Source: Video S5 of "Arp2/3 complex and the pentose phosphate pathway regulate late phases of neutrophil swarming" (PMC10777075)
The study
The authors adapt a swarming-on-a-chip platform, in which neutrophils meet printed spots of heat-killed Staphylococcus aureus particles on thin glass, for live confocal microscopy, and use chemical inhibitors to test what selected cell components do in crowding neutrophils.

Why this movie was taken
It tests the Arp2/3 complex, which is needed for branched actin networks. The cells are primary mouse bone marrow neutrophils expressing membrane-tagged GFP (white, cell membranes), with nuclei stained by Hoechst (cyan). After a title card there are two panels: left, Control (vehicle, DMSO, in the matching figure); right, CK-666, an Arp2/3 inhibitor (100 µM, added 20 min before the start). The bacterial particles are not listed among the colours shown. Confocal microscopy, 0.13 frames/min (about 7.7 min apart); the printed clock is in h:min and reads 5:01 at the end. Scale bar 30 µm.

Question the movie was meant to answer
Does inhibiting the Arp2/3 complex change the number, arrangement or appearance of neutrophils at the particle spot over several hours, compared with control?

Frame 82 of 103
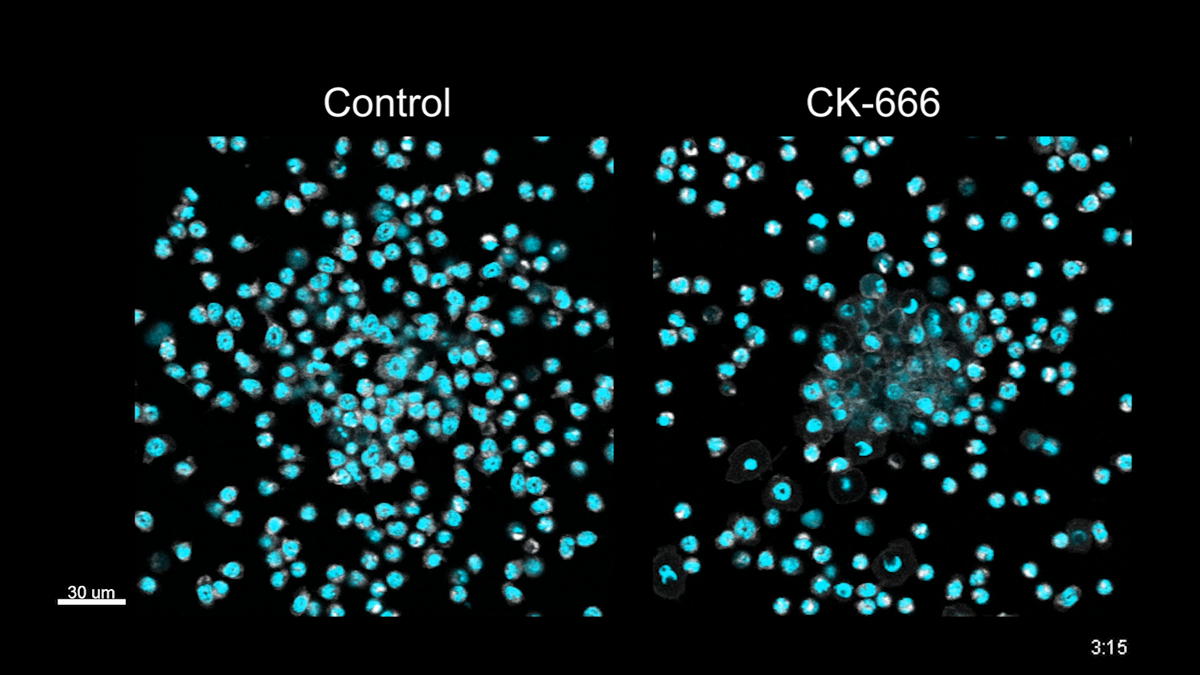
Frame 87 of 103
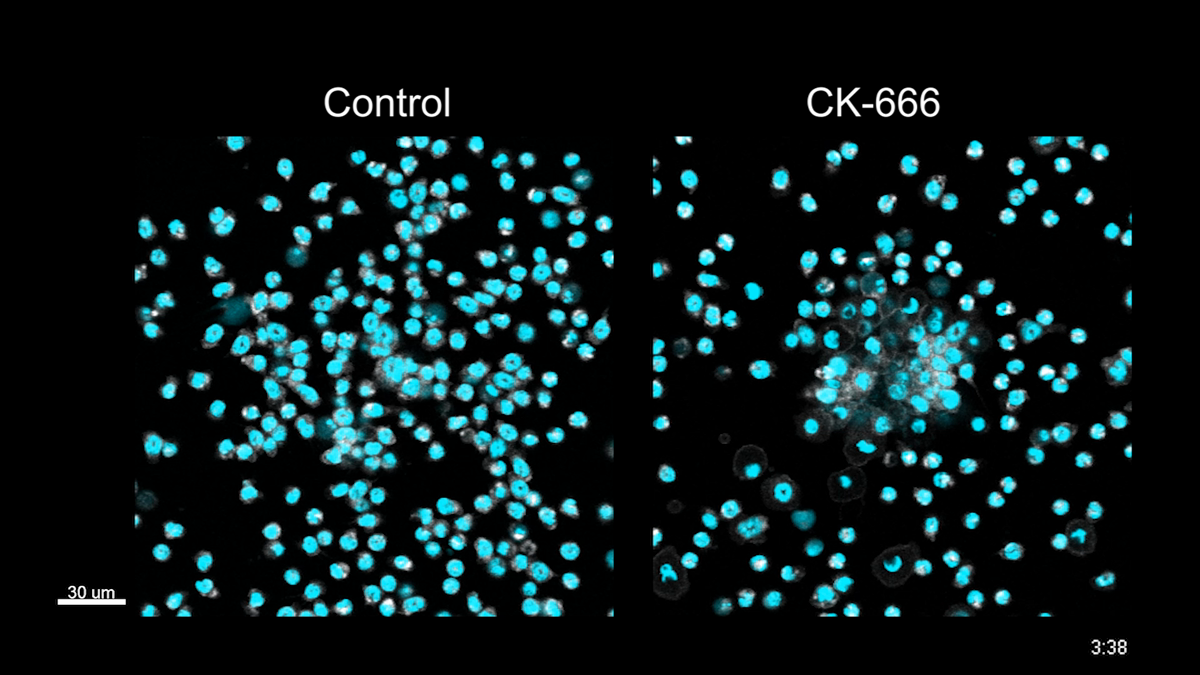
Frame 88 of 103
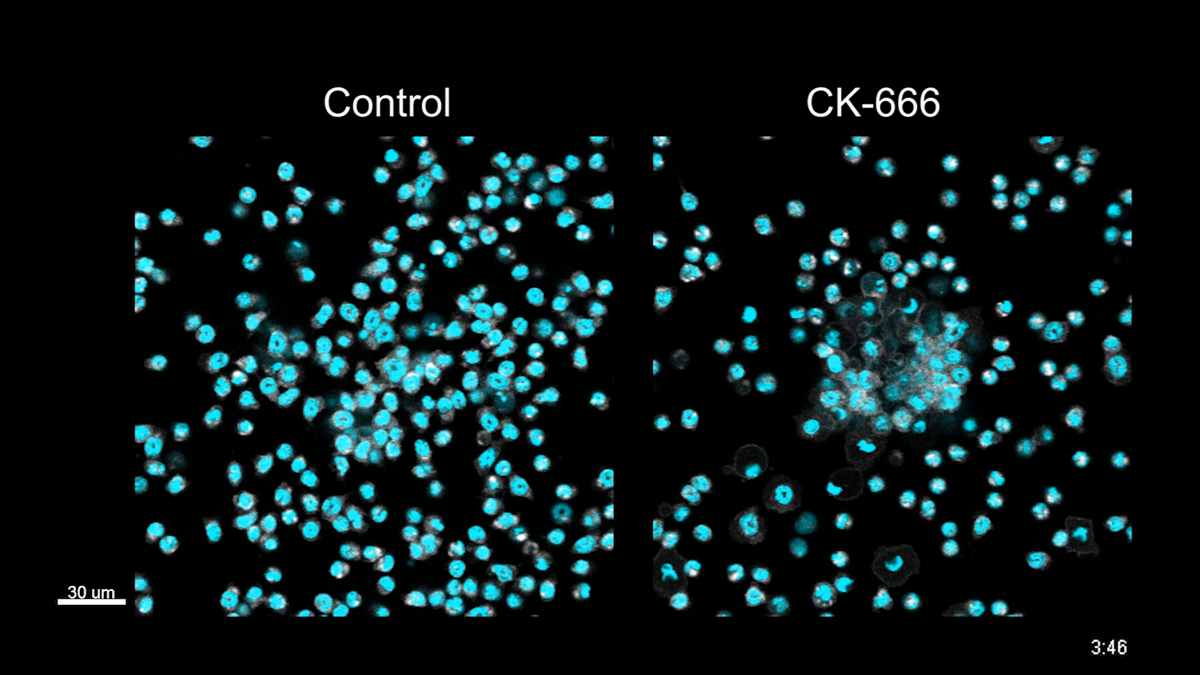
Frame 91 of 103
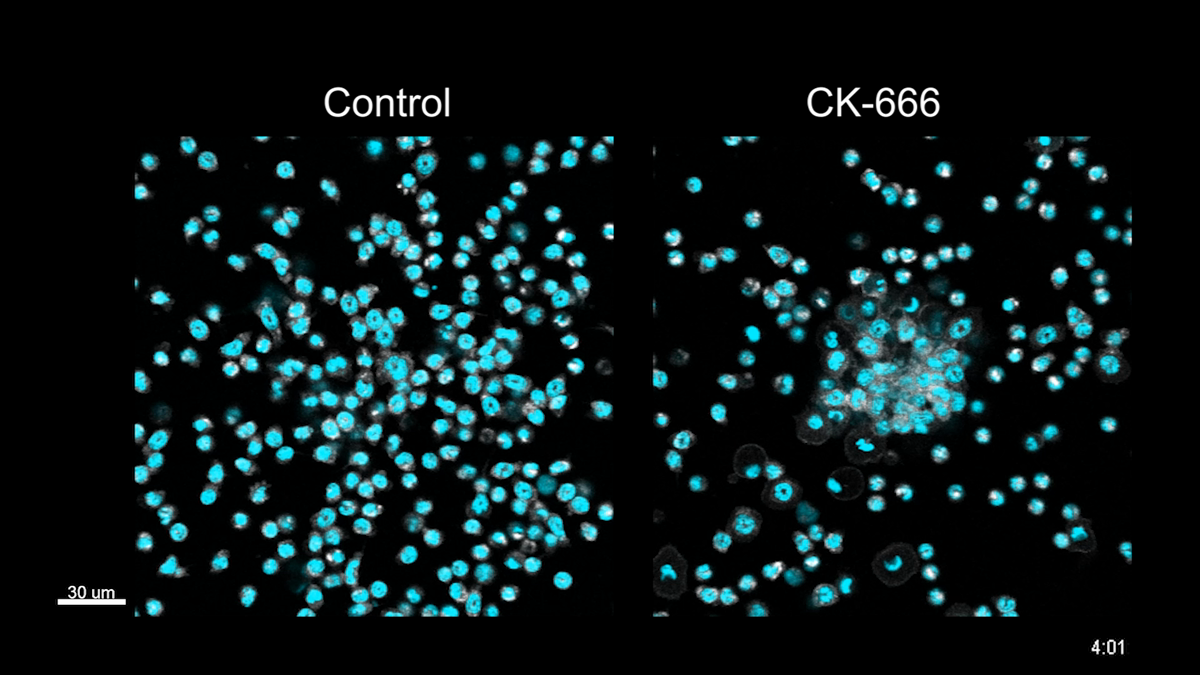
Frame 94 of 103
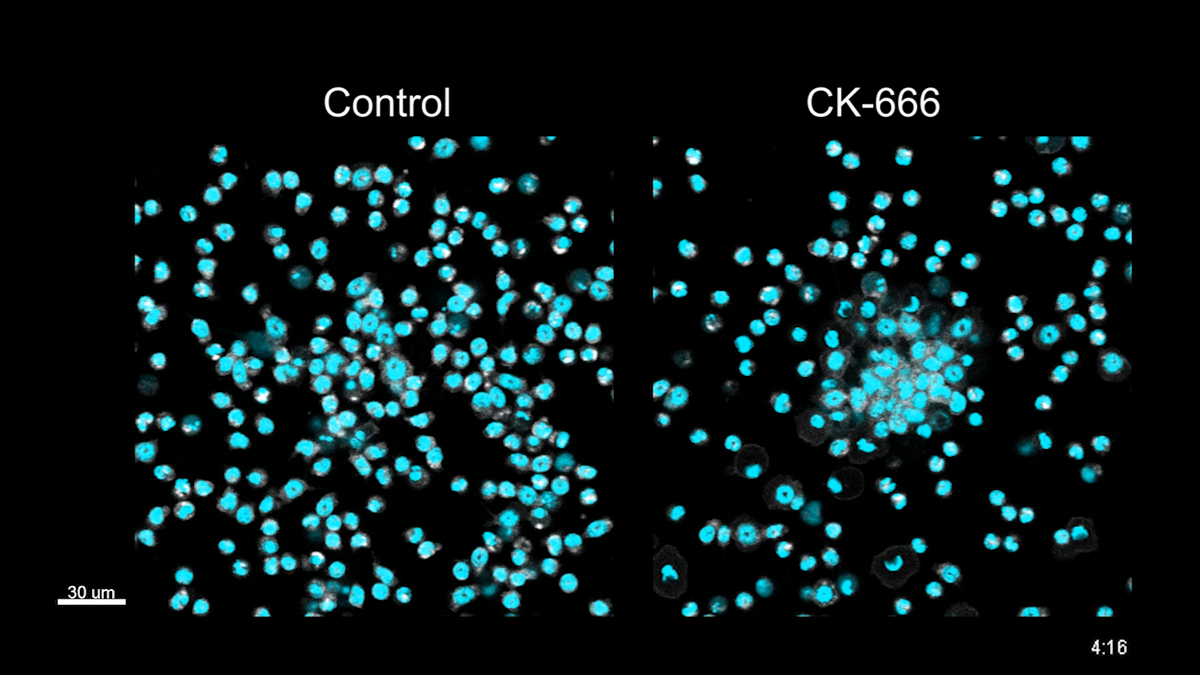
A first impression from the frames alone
Second wave of neutrophils builds on an immobile older swarm under Arp2/3 inhibition, then also stops moving. Seen: at 3:15 the treated swarm is a dim membrane mesh. By 3:31 compact cells with bright nuclei pack one flank, by 3:38 a second group is present, and by 4:01 one patch spans most of the target and persists to 5:01. Nuclei elsewhere do not brighten to match at onset, so focus alone is unlikely. Known: dying cells and the LTB4 relay can recruit neutrophils. Inference: after more than two hours without refilling, a new cue, perhaps from failing first-layer cells, restarts the relay, and branched actin is dispensable for arrival but not for later exchange. Two separate start points suggest more than one source.

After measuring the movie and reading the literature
Fresh neutrophils pile onto a dying swarm
In the one drug-treated swarm filmed, the first crowd of neutrophils turns pale and still, and about three and a half hours in, healthy-looking neutrophils from nearby pile onto it, an event the source paper already reports and puts down to cell death.

The cause of this event cannot be tested in this movie: there is no death dye, no z-stack and no blocker after the first wave. What can be tested is whether a second wave happened, and whether it is known.

Neutrophils that meet a patch of bacterial particles call in others and form a swarm. The right panel shows one swarm treated with CK-666, which blocks the Arp2/3 complex. In 1 of 1 treated swarm, and 0 of 1 control swarm, a second group arrives late.

Bright membrane covers 48% of the target at 45 min and 3-12% from 2:30 to 3:23. In 17 steps from 1:23 to 3:23 no disc in the target brightens by more than 14.1; then the east rises by 39.8, the west by 32.0 one step later, and the centre fills. The rise lasts: 35.6 over three points, against 25.5 at most outside the swarm. Nuclei beside the east flank fall from 15 to 10 in the same step and to 6 by 4:08. The still part of the cluster does not shift, and outside nuclei keep their brightness at onset. So neighbours most likely stepped in.

Some measurements weaken the story. The west rise alone is within what moving cells produce outside, and fades in one step. Counted nuclei in the target barely rise, and nuclei become fewer across the field, not only on the east. The newcomers slow but do not stop: 0.45 correlation over the last 45 min, against 0.76 in the same place before the wave. Two sources are not shown.

The paper already reports the core. CK-666 kills crowding neutrophils, an inactive compound does not, and 'secondary waves of intact neutrophils from peripheral regions' follow, citing Figure 4D and this video, with death-triggered re-compaction as the stated parallel. Figure 4E plots a modest mean rise from 3 to 4 h with overlapping error bars. The first reader's idea of a cue from failing cells is therefore the authors' own. Death remains the likeliest trigger, but exposed leftover particles would fit too. LTB4 was tested only on swarms without CK-666, at 15 and 120 min. A special need for branched actin in later exchange is not supported, since dead cells would not leave anyway.

The two other movies opened lack CK-666 and are shorter, so repetition rests on the paper's plot.

Verdict: correct observation, already published with this video. What is left is small: position, order and partial settling in one swarm.

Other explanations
(a) Focus change or cells already above the plane: about 5%. Against: east neighbours fall from 15 to 10 as the flank fills, still mesh registered, outside brightness steady. For: single view; later global dimming.
(b) Chance wandering, settling or flow: about 7%. Against: the sustained target rise (35.6) exceeds every outside disc (25.5 at most) and the group stays for 90 min. For: the west jump alone is within the outside range, and there is only 1 swarm.
The following are alternatives to death as trigger, given real arrival (35% together):
(c) Leftover bacterial particles exposed as the first layer fails: about 20%; particles are not shown.
(d) Drug effect fading: about 10%. Against: the first wave formed under the drug and outside cells moved throughout (frame-to-frame correlation 0.16-0.38).
(e) Another cue: about 5%.
Separate claim, two independent sources: weakly supported. The flanks differ by one time point and only the east shows clear loss of neighbours.

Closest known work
Nearest: PMC10777075 (source, opened): same movie, same event, same death-based explanation. Left over: only rim position, order, timing and partial settling, in 1 swarm. PMC8298094 (opened in passages): two waves of recruitment at zebrafish tailfin wounds, and swarms around pioneer cells that release chromatin; different tissue, no actin inhibitor. PMC9038224 (opened in passages): review; lytic death is assumed to add attractants, though human neutrophils can swarm on heat-killed S. aureus particles without signs of death; no CK-666. PMC7372224 (opened in passages): calcium alarm signals at zebrafish wounds, including contact with dying cells; my word search for a second wave returned nothing. PMC9576560 (opened; word search returned only a reference): LTB4 in swarming to fungi. The 2013 paper 'Neutrophil swarms require LTB4 and integrins at sites of cell death in vivo' was seen only as a citation.

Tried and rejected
Nuclear count in the target as main readout: packed nuclei merge. Random sample of 400 outside patches as noise level: replaced by the full scan, which has a higher maximum (32.8 against 23.8). Fixed flat cells as focus markers: patches caught passing cells; the cluster-top patch stayed at 25-30 apart from 37 and 40 at single points. Old-area correlation of 0.31 over a window that included the onset frame: replaced by a window ending before onset, 0.49-0.54. Search for lysis before 3:31 on the east flank: nothing distinct seen, but uninformative at this frame interval without a dye.

